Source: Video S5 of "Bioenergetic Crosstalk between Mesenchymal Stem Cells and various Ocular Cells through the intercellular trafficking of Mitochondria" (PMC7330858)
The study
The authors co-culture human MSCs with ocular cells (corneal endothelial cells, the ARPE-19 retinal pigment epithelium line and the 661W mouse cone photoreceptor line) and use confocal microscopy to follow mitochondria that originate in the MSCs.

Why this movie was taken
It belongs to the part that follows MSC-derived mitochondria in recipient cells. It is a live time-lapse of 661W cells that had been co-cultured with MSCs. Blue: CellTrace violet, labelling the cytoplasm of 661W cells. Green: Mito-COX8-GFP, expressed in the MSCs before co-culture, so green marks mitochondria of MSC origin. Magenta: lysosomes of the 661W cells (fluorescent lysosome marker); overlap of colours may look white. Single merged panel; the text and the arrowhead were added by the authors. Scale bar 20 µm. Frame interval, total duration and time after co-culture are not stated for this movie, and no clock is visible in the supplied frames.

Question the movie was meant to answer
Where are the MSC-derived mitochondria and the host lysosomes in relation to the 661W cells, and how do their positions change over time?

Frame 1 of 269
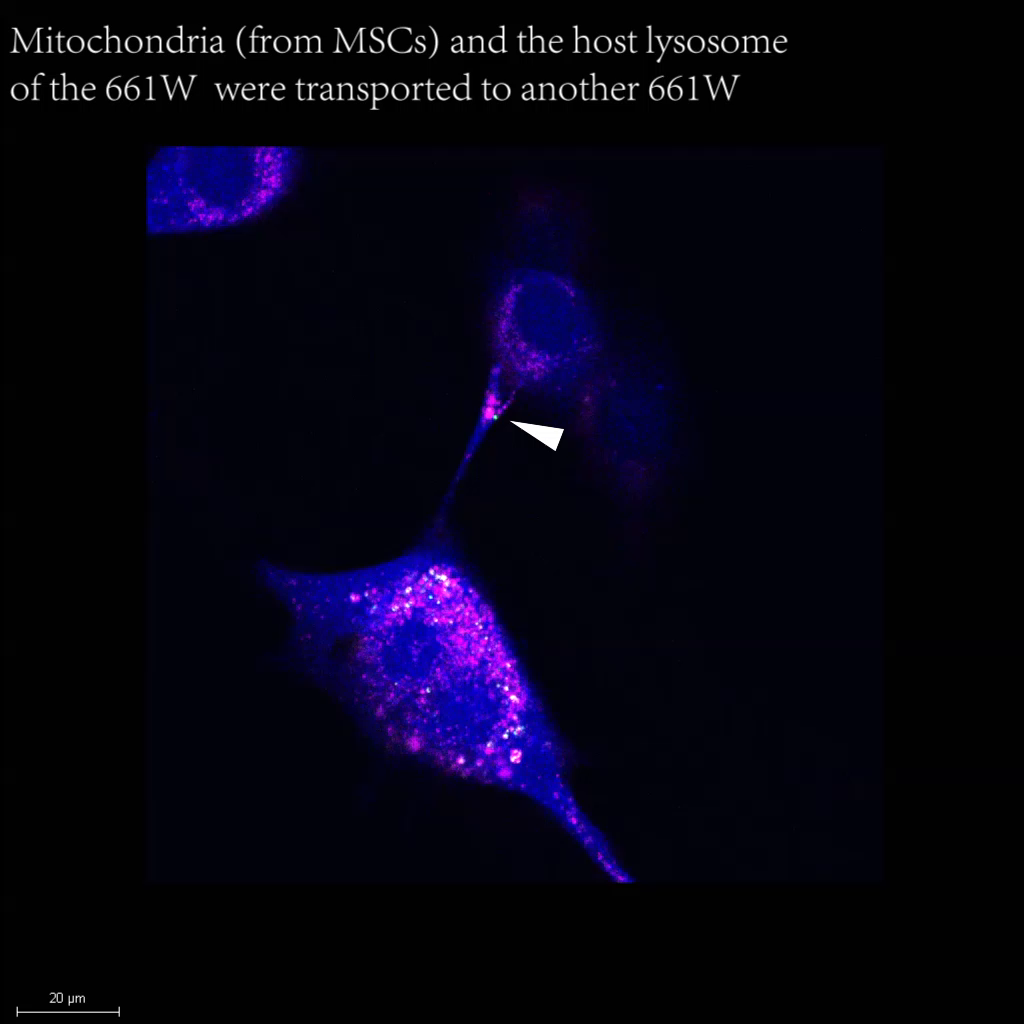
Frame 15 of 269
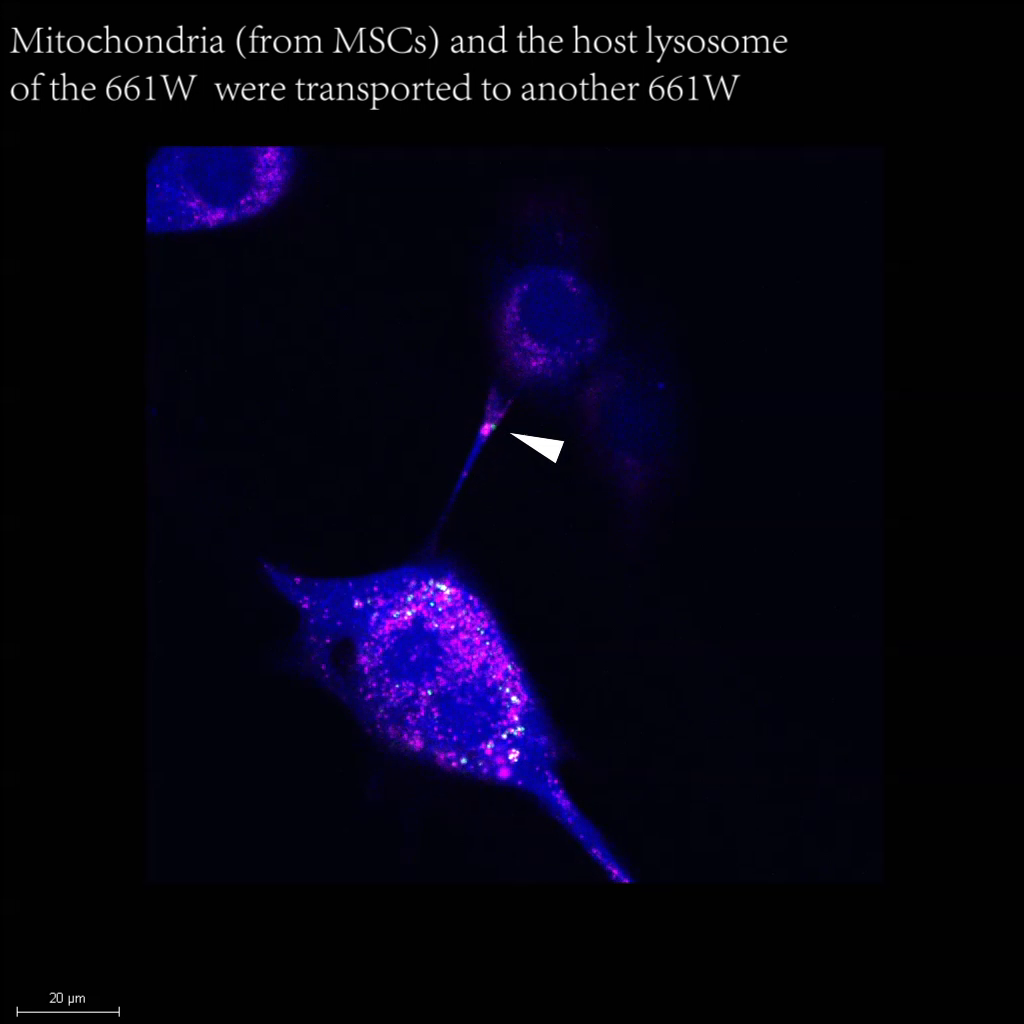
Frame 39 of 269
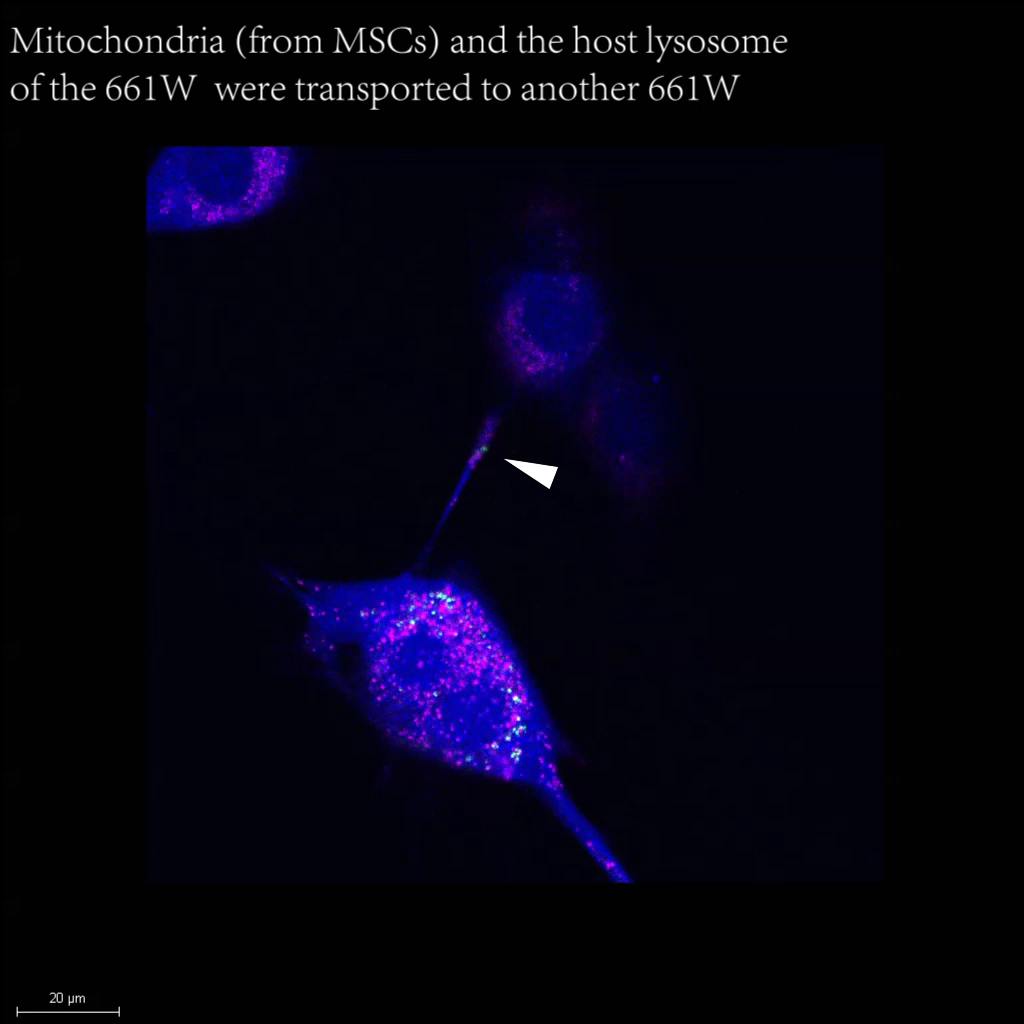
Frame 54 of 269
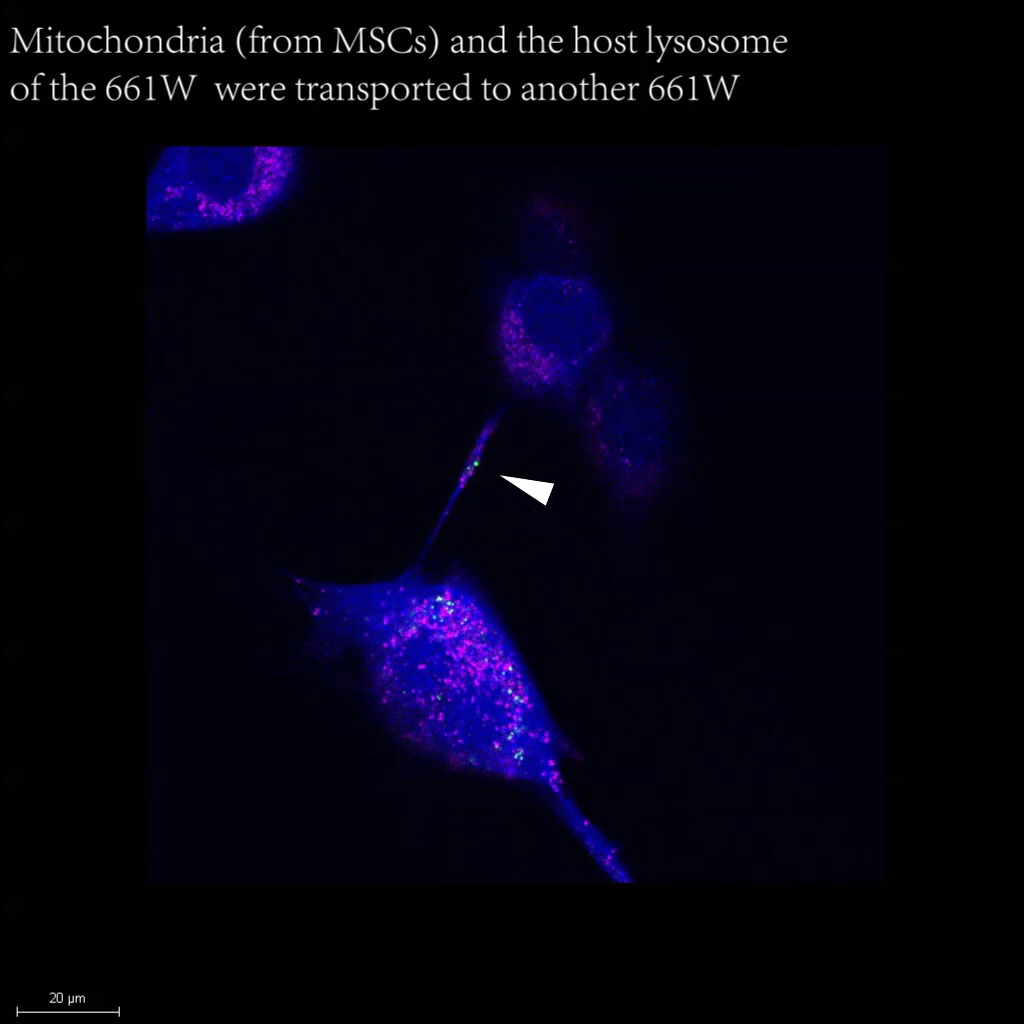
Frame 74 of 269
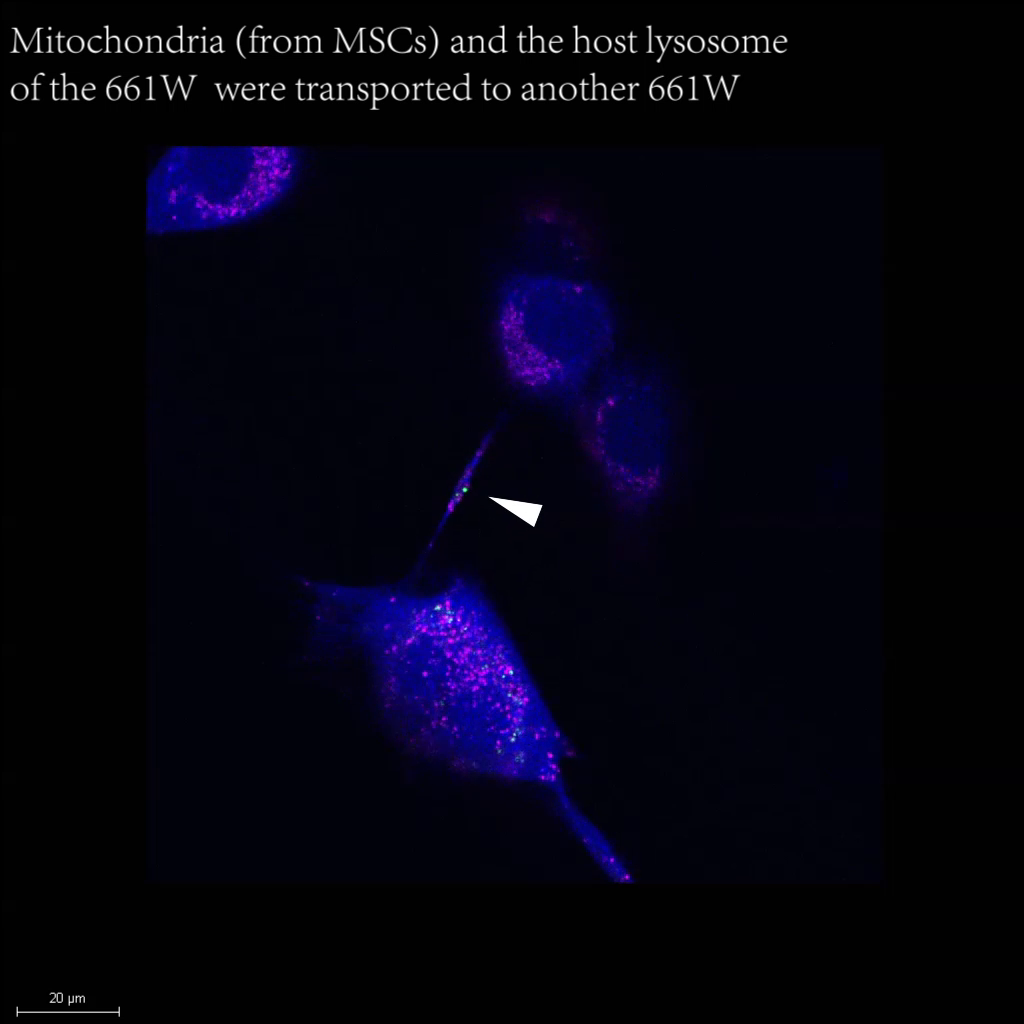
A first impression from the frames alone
Cargo in the 'transfer' process may be recovered by the GFP-rich cell rather than passed between 661W cells. Frames: the GFP pair and lysosomes move only toward the large cell, which already holds many GFP puncta. The process's forked tip narrows and separates from the neighbour by frame 39, and the neighbours show no clear GFP in the imaged planes. By frame 256 the remnant looks like a spike of the large cell. Inference: the cell may have extended its own organelles into a protrusion and drained them back when contact failed. Such recovery would look like delivery in a movie that starts late. A neighbour donating its only GFP before frame 1 is not excluded.

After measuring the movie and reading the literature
"Transfer" bridge looks like a retracting cell arm
In the one movie shown as a cone-like cell passing a borrowed mitochondrion to another through a nanotube, the bridge itself shortens into the mitochondrion-rich cell as its contents move the same way, so the clip may show a cell pulling in its own arm; who owned the arm is untested.

Who owned the process before frame 1 cannot be tested here: all the 661W cells carry the same dyes, only one plane is seen at a time, and there is a single event. What follows is about that one process.

The paper uses this movie to say that a 661W cell that received mitochondria from a stem cell can hand them on, with lysosomes, to another 661W cell through a nanotube. The first reader suggested that the GFP-rich cell was instead taking back its own organelles.

The motion is real and one-way. The GFP pair travels about 38 µm away from the small neighbour and toward the GFP-rich cell. In the lysosome kymograph 0 of 8,641 scored pixels points to the neighbour, and the measure does find reversed and synthetic counter-moving tracks. A reference cell shifts less than half a pixel, although the large cell's own edge also recedes.

The bridge does not stay in place. Its neighbour-side end recedes until only a spike of the large cell is left, with the GFP still in the spike at the last frame. A thread and then beads remain on the old path. The match is not perfect: in frames 31-61 the cargo advances faster than the tail, so some movement or stretching inside the process is also present. If the Figure 6C clock is read correctly and sampling is even, peak speed is about half a micrometre per minute, slow for motor transport.

The large cell holds a median of 45 GFP spots, the neighbour none. Weak green maxima do occur in the neighbour in 50 of 269 frames, but another cell shows similar ones in 130. A spot a quarter as bright as the pair would be found; one an eighth as bright would not.

Two details need correcting. A thread reaches the neighbour until about frames 115-131, well after frame 39. And the cargo is not seen to enter the cell body.

The wide fork touching the neighbour in frame 1 might be the foot of the large cell's arm or the root of a neighbour's arm, later broken off and absorbed. Shortening is seen; return of the cell's own organelles is inferred, at about even odds or slightly better.

Figure 6B-C are stills from this movie and offer no test of origin. Earlier work already warns that nanotubes resemble retraction fibres, and confirmed exchange between photoreceptors is rare. The caution is known; this is one likely case. Decisive tests: two-colour 661W cells, volumes from before contact, and photoactivation of one cell.

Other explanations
1. Authors' reading: the neighbour passes mitochondria and lysosomes through a nanotube (about 18%). For: net motion into the large cell; fork at the neighbour's edge; cargo outruns the tail in frames 31-61. Against: no pair-like GFP in the neighbour (median 0 spots); no organelle could be followed out of its body; the conduit shortens. Not excluded before frame 1.
2. The process was the neighbour's or shared, was severed near the neighbour and absorbed by the large cell (about 17%): a real transfer by scission. For: fork, late thread and beads. Against: no pair-like GFP in the neighbour; in frame 1 the process already joins the large cell through a broad base. These labels cannot separate it from the best explanation.
3. Late division bridge (<5%): no midbody marker; very unequal GFP.
4. Drift, focus or compression artefact for the motion (<2%): reference cell shift <=0.4 px; tracks cross the refocus steps. Focus does plausibly explain the base gap and brightness changes.

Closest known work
Nearest as a caution: PMC4476149 (opened at passages): some TNTs strongly resemble retraction fibres and cannot be clearly told apart. PMC13105407 (opened at passages): shape alone does not separate TNTs from filopodia or retraction fibres; suggests actin retraction at one end may drive fission. Nearest experiment: PMC8567251 (opened at passages): tracked lysosome and mitochondrion exchange between cultured photoreceptors, only 1 and 2 confirmed events in 50 connected pairs; primary cells, no retraction-as-delivery case in the passages read. PMC8591540 (opened at passages): connected protrusions are suspended with a distal swelling, unconnected ones attached with growth cones; MitoTracker puncta move along connected ones. PMC7330858 (opened): the same movie read as transfer. What is left as new: only the application of the known caution to this one event, with measured shortening and direction.

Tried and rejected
Lysosomes or GFP moving toward the neighbour: none in 1 process (0 of 8,641 kymograph pixels; reversal and synthetic controls passed). Lysosomes leaving the neighbour's body in frames 1-40: none could be followed, though some start in prongs at its edge. First GFP count in the neighbour was contaminated by the arrowhead; redone with it masked, leaving weak maxima in 50 of 269 frames. Strictly rigid motion of cargo and tail: rejected for frames 31-61. Drift: rejected. Process width and base gap do not settle ownership. Six literature searches gave no retraction reading of this movie.

